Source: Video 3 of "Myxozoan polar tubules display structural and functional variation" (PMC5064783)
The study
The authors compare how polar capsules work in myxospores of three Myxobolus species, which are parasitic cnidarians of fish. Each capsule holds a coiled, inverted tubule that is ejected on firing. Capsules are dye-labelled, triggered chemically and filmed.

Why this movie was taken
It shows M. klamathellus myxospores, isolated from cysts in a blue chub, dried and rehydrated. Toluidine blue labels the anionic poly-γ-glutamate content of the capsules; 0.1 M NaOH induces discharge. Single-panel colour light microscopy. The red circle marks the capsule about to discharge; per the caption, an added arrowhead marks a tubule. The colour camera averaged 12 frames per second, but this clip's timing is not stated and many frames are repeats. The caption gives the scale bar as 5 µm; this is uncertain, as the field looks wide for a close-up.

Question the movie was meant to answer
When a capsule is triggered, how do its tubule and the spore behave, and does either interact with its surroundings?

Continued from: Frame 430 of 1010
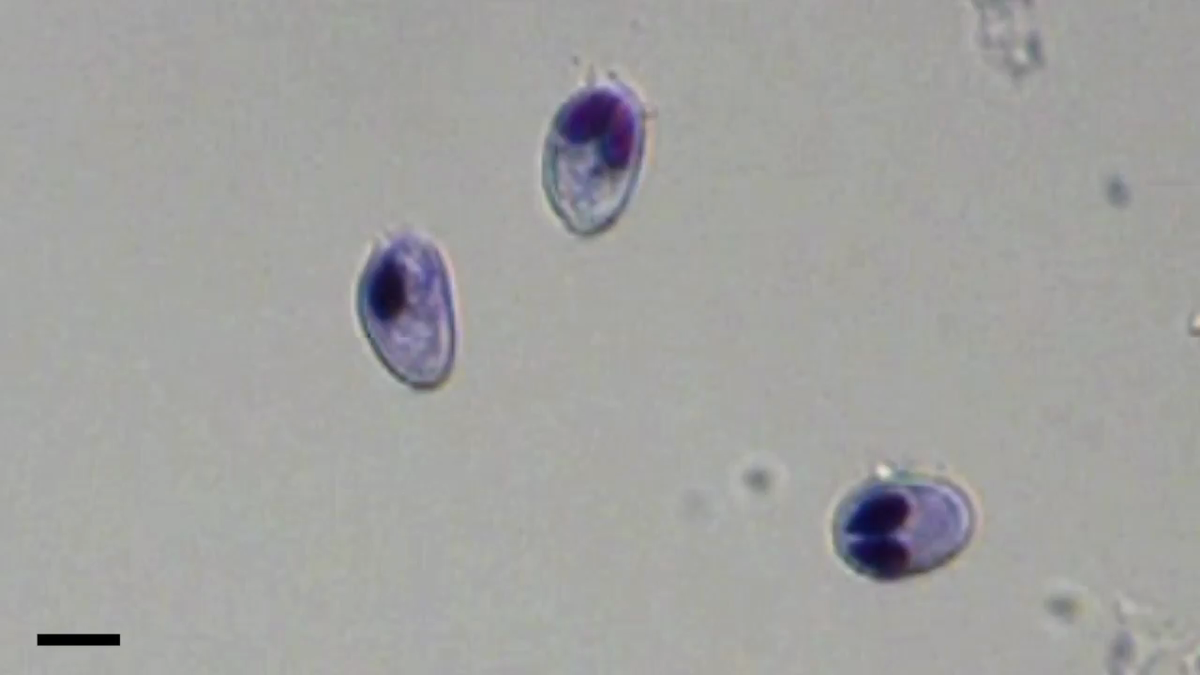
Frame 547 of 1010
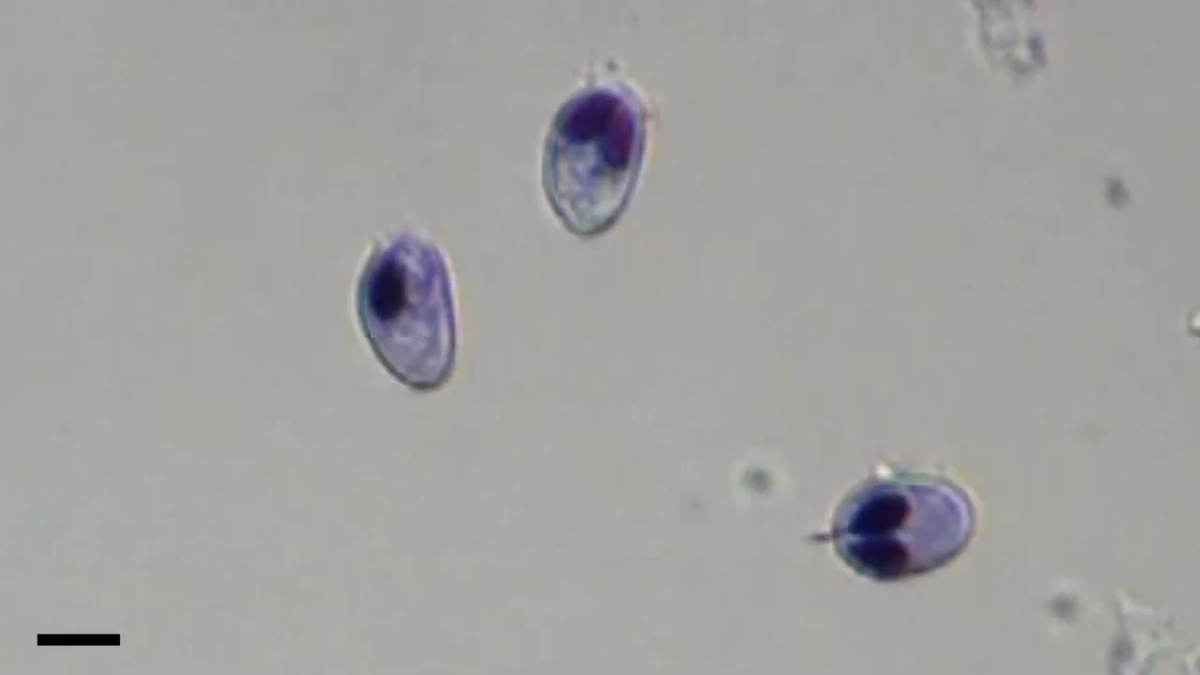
The replayed capsule has opened again and everted the first short stretch of its tubule. It stayed closed, with both capsules fully stained, until the stub appeared abruptly at the front pole. The stub has since remained about the same length and straight, with no clear further extension. Eversion may therefore have two phases: the apical plug gives way and a short base emerges, then the rest is driven out explosively. A brief stall could come from friction as the tightly packed tubule begins to turn through its narrow opening. However, the slowed clip may simply be holding one exposure, so the pause is suggested, not proven.

Neither capsule has visibly shrunk or paled and no stained cloud surrounds the stub, so opening the capsule does not by itself cause noticeable loss of polyanion. The spore hasn't recoiled, and the stub touches nothing, so the later pull toward the uppermost spore has no counterpart at this stage.

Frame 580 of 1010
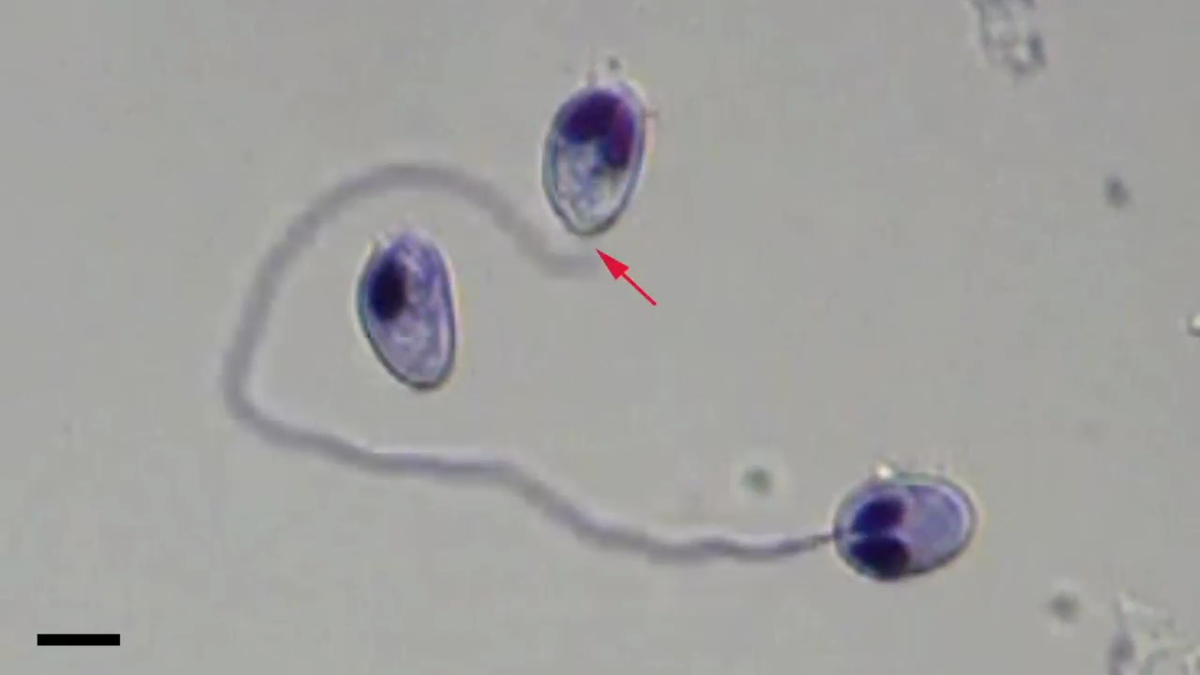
The capsule has again driven its tubule from short stub to full extension, about eight spore lengths, in a single step, and even the slowed replay catches no intermediate. Eversion was therefore probably completed between two camera exposures, perhaps within a tenth or two of a second at the stated average rate. Stored pressure can explain such speed; growth could not.

The capsule nearer the other spores has lost about a third of its dense area and roughly half of its stain, while its partner is unchanged. No stained cloud surrounds the front pole, so what left is probably now inside the tubule: the uncoiled tubule itself plus polyanion that moved into it. Full extension therefore doesn't require the capsule to empty, but much of its load goes out with the tubule, before any visible release into the medium.

The blurred tip stops just short of the sharply focused uppermost spore, probably at another depth, so attachment to that spore is not shown at this stage. Neither neighbour moves, and the firing spore doesn't visibly recoil. The tubule then stays unchanged while the arrow fades in. This hold scales with the quarter-speed replay, so it is not an extra freeze, but it is probably one exposure and can't show exactly how long the tubule stays extended before shortening.

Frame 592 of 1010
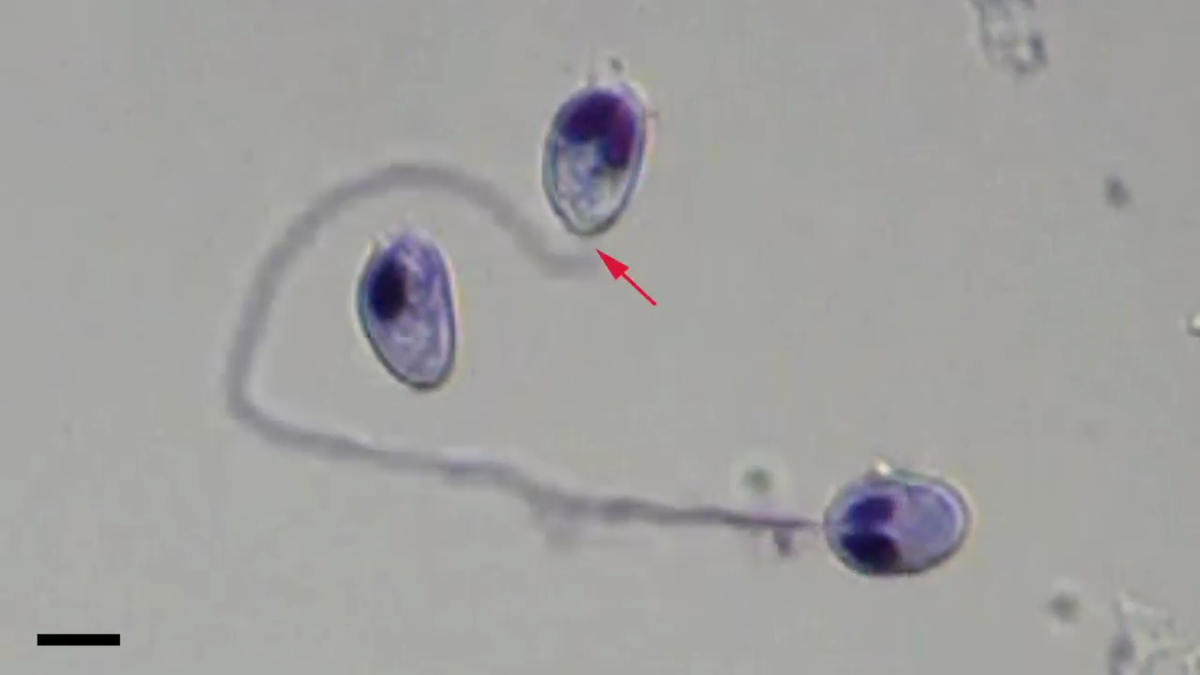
The everted tubule starts to shorten, and it does so from the end nearest its spore. The wavy stretch by the front pole straightens in one step and the spore moves forward by about 5% of its length, swinging slightly into line with the tubule, while the far loop and tip keep their positions. Slack is therefore taken up locally before tension reaches the distal part, probably because drag or a contact holds that part in place. The slowed replay still shows no intermediate step, so this contraction's speed can't be measured.

The fired capsule drops in the same step to about half its original dense area and some 30% of its original stain, so most of its load has left by the time pulling begins, though some may be inside the tubule rather than in the medium. A small stained tag now hangs beside the tubule near the front pole. Only isolated patches remain along the old path, which favours early leakage or a small kink over a motion remnant, without excluding it. The uppermost spore has barely stirred, so nothing yet shows that the tubule is attached to it.

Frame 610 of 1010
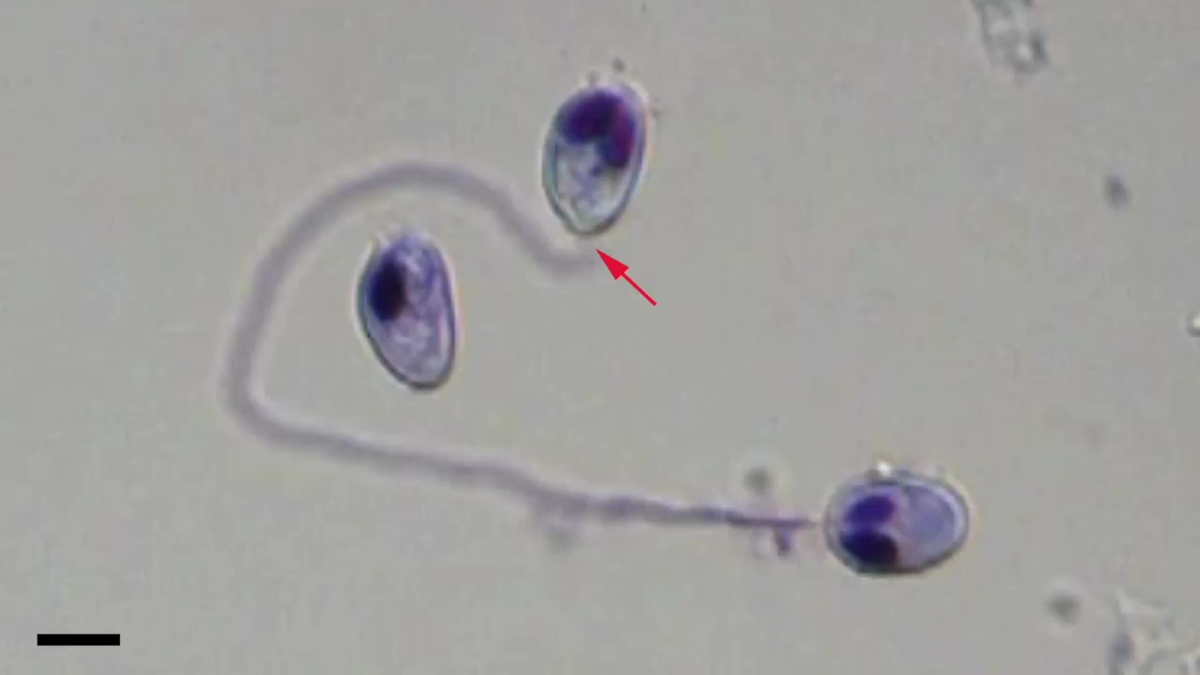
The tubule and its spore did not visibly change: the stretch nearest the front pole remains straightened, the far loop and tip hold their places, and the fired capsule stays at about half its original dense area. This is probably one exposure held by the slow-motion edit, so it doesn't show that shortening really pauses after taking up the first slack. For the same reason, the persistence of the small tag beside the tubule is not independent evidence that it is a real structure.

A faint metachromatic tint lies around the tubule and tag near the front pole, where toluidine blue may be binding a little polyanion that has leaked out. If so, leakage into the medium begins around the first pull, while the fired capsule still shows a stained core. The uppermost spore hasn't moved, so the anchor remains unidentified.

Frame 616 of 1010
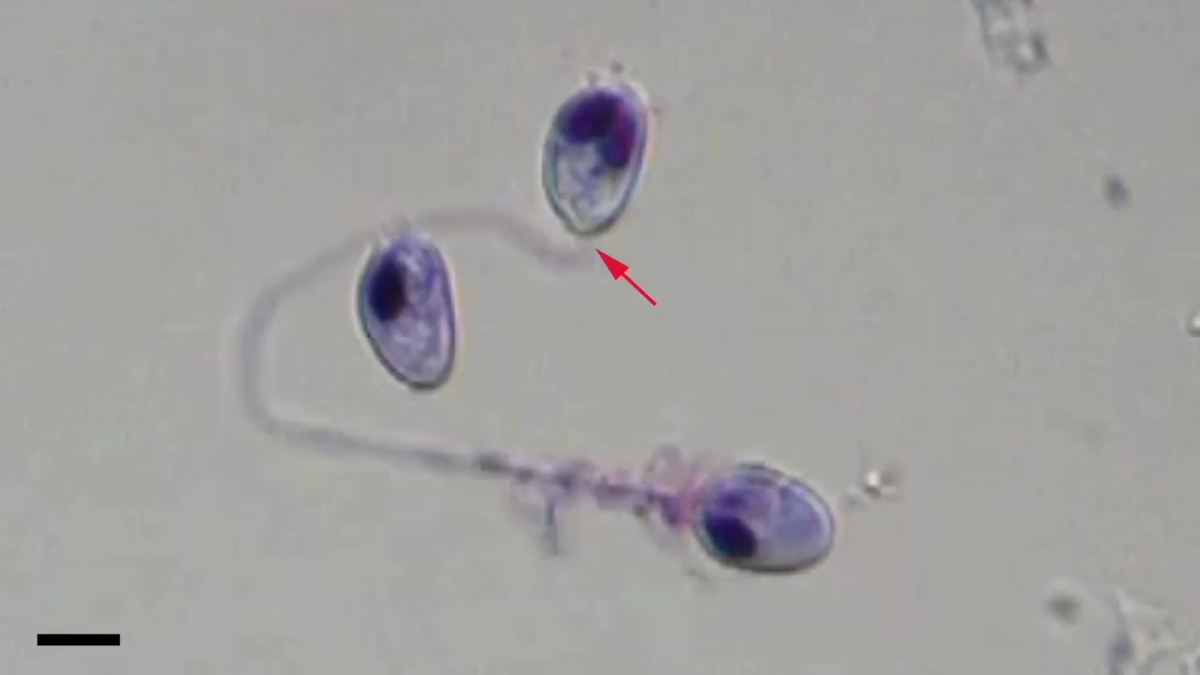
The fired capsule now loses most of what stain it had left as its tubule pulls the spore forward by about one spore length. The capsule pales while its partner stays dense, and metachromatic tufts surround the front pole and nearby tubule. This fits polyanion escaping into the medium, probably at the tubule base or through its wall. Because both changes appear in one step, their order and causal link remain unresolved.

The tubule shortens by roughly a fifth. Its far loop moves inward across the near neighbour's front pole, so tension or shortening now reaches beyond the slack near the spore, while the tip holds its place. The distal tubule also looks narrower and fainter, perhaps because it deflates as contents leak, though a focus change could do the same.

The side patch seen earlier persists and now joins the tubule as a tuft, which favours real material over a motion remnant. A particle left behind the spore and the still neighbours argue against bulk flow, but the tip's anchor remains unproven.

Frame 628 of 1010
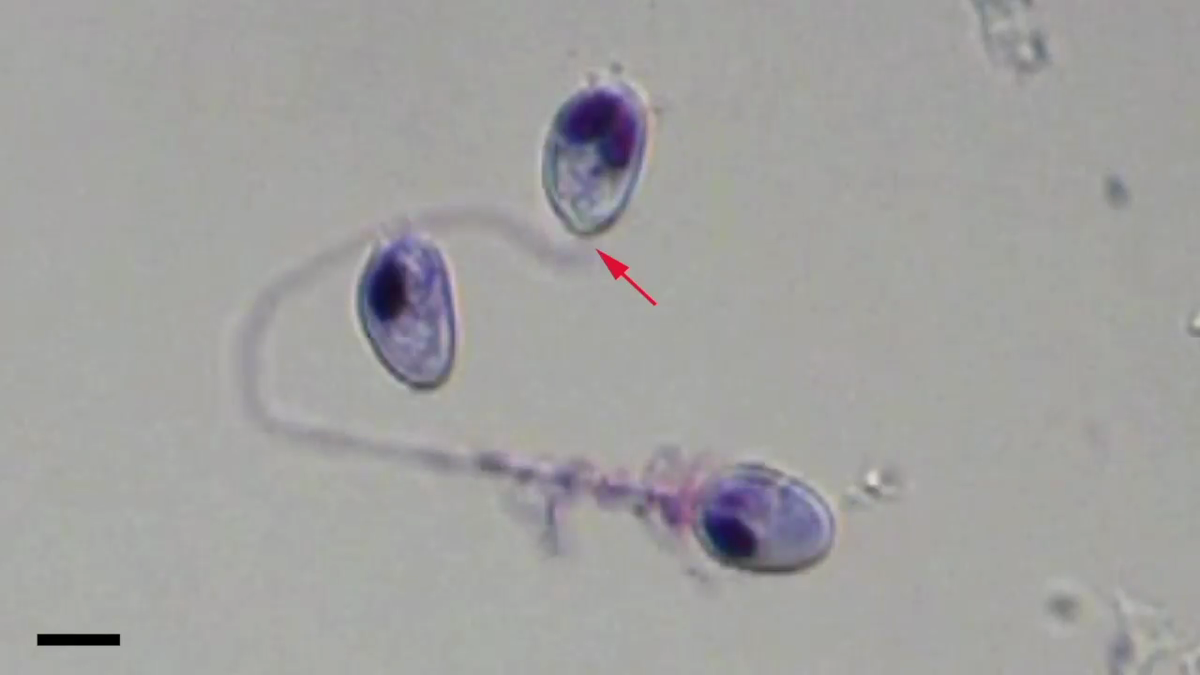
The tubule, its spore and the escaping capsule contents did not visibly change. This is probably one exposure held by the slow-motion edit, so it doesn't show that the tubule pauses between pulls or that the shed polyanion stays put instead of diffusing away.

The held image does show where the material lies. Metachromatic tufts are densest at the front pole and continue only along the straightened stretch nearest the spore, ending near a dark knot, while the loop beyond is smooth and bare. Polyanion therefore probably escapes around the tubule's base or through its proximal wall, not from the distant tip, where no stained cloud is visible. The distal tubule is out of focus, however, so a faint release there could be missed. The bare loop is also still curved, as expected if tension has not yet straightened it. The uppermost spore hasn't moved, so the tip's anchor remains unidentified.

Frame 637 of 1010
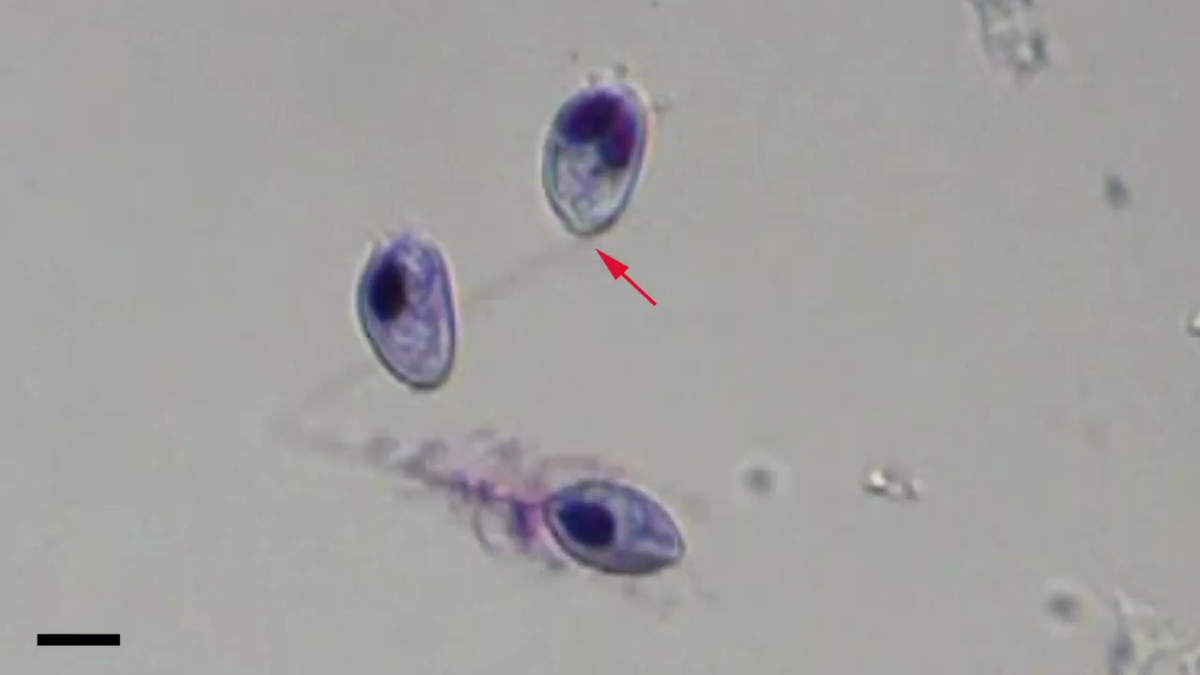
The contracting tubule now pulls along its whole length. In one step the spore advances by about another body length, the tubule's visible path shortens by roughly a third, and its broad loop collapses into two nearly straight stretches meeting at a sharp bend. A tubule under tension only between spore and tip would run straight, so drag or brief sticking probably still holds that bend.

The tip holds beside the uppermost spore, which so far turns by less than 1° even with the tubule drawn straight, so the tip is probably anchored, perhaps to the glass. The distal tubule is much fainter and thinner, consistent with deflation or stretching, though defocus also contributes.

Stained tufts now lie along the tubule ahead of the spore's new position, with faint wisps left beside the spore. Some were probably carried forward and some freshly released, so a single step can't show how firmly the material clings to the tubule. The spore has rolled toward edge view, hiding the pale fired capsule; its dense partner remains loaded.

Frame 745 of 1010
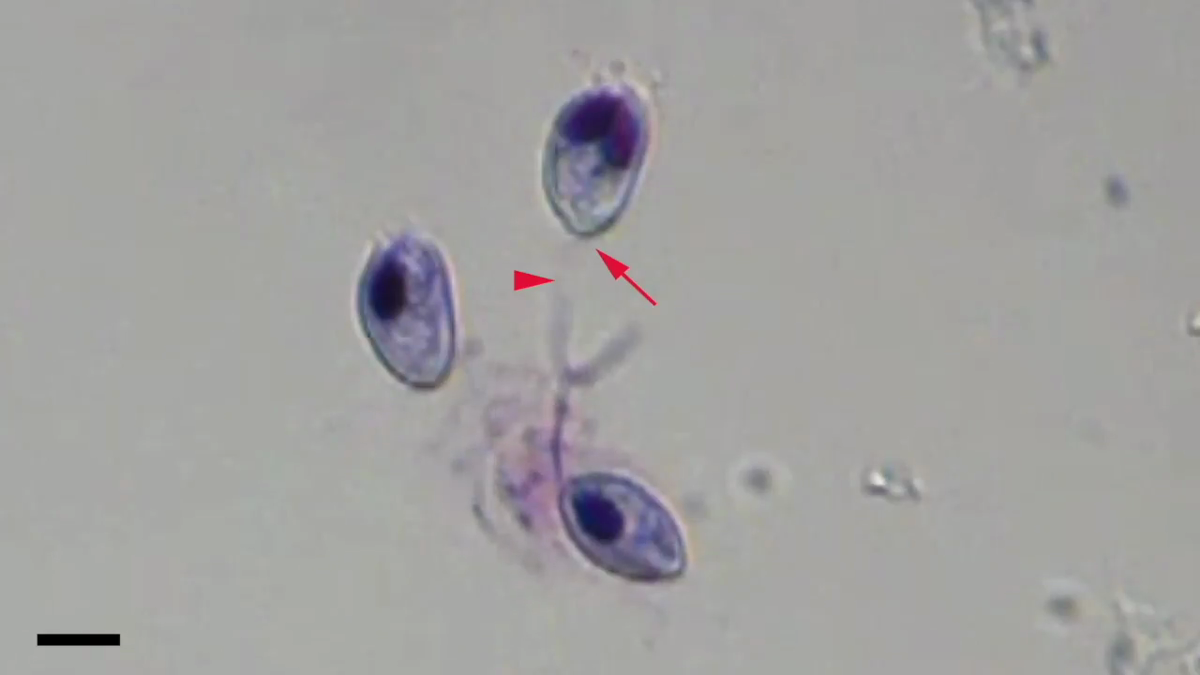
The tubule pulls free of the drag at its sharp bend and takes up the slack in one abrupt step, then stops shortening. It now runs about 1.6 spore lengths from the front pole toward the uppermost spore's rear, well under half its previous path. Even if the side arm is a doubled-over loop, that accounts for only part of the missing length, so the wall itself has probably contracted as well as folded. The arm's free end in open medium fits a collapsed loop.

The spore pivots toward the new line of pull but barely advances, because this shortening mostly removes the detour. The arrowhead marks the faint far stretch of tubule; its link to the uppermost spore is barely visible. That spore turns about 1° further soon after the sweep, a shift of under 1% of its length, while the near neighbour stays still. This is what a weak tug through the tubule would do, but the turn is small and partly follows the shortening, so the anchor stays unresolved.

Most of the stained material stays behind as the tubule swings away, then loosens slightly: it is probably a loose polyanion gel dispersing in the medium. The second capsule remains loaded.

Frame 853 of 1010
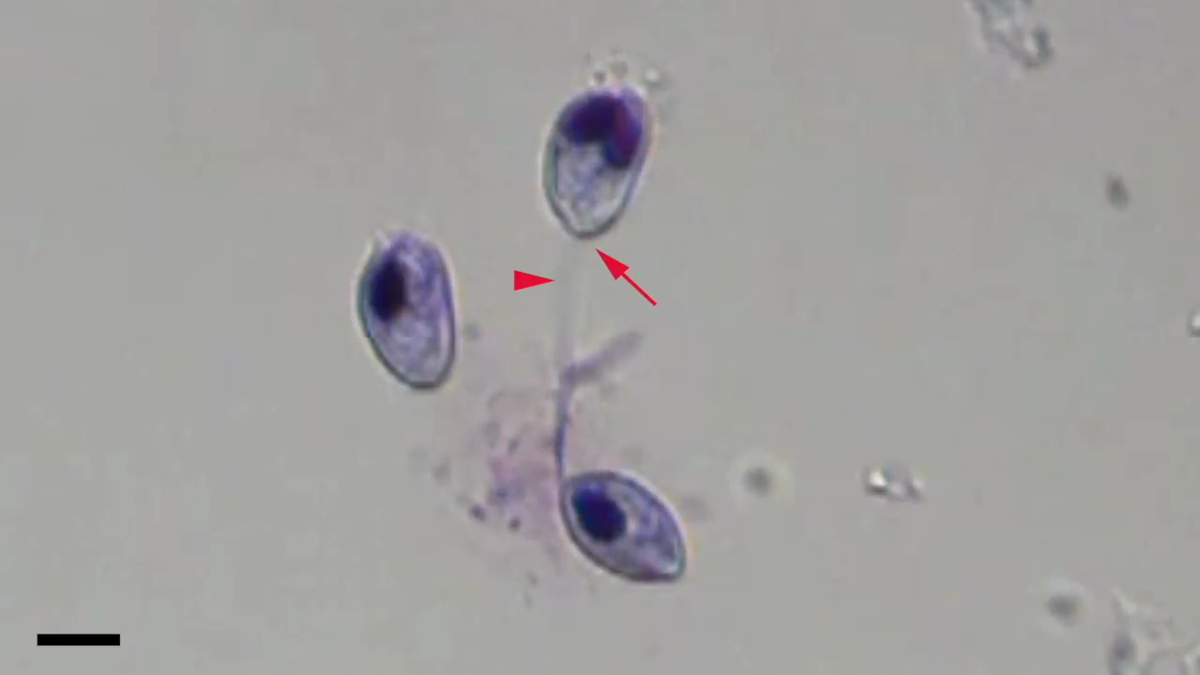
The tubule has stopped contracting and now holds its spore in place, while the shed capsule contents disperse beside it. The specks keep shifting and fading through this interval, so these are fresh exposures rather than a held image, and the stationary spore, fork and side arm show that the contracted state really lasts. Contraction is therefore probably spent, or balanced by the far anchor.

The far tubule changes in two stages: the stretch beyond the fork first narrows abruptly, then pales until near the end of the interval, while the side arm keeps its stain. Residual contents draining away or thinning under tension could explain this, though a focus shift could too. A faint line still leads to the uppermost spore's rear. That spore turns nearly 1° more in the first half of the interval and then stops; the near neighbour does not follow. Some coupling through the tubule is possible, but a turn already under way before discharge weakens the case.

The metachromatic haze thins gradually as its curved strands break into compact specks. This suggests two components: soluble polyanion diffusing away, and denser clumps of polyanion–dye complex or capsule debris dispersing more slowly. The second capsule remains densely stained.

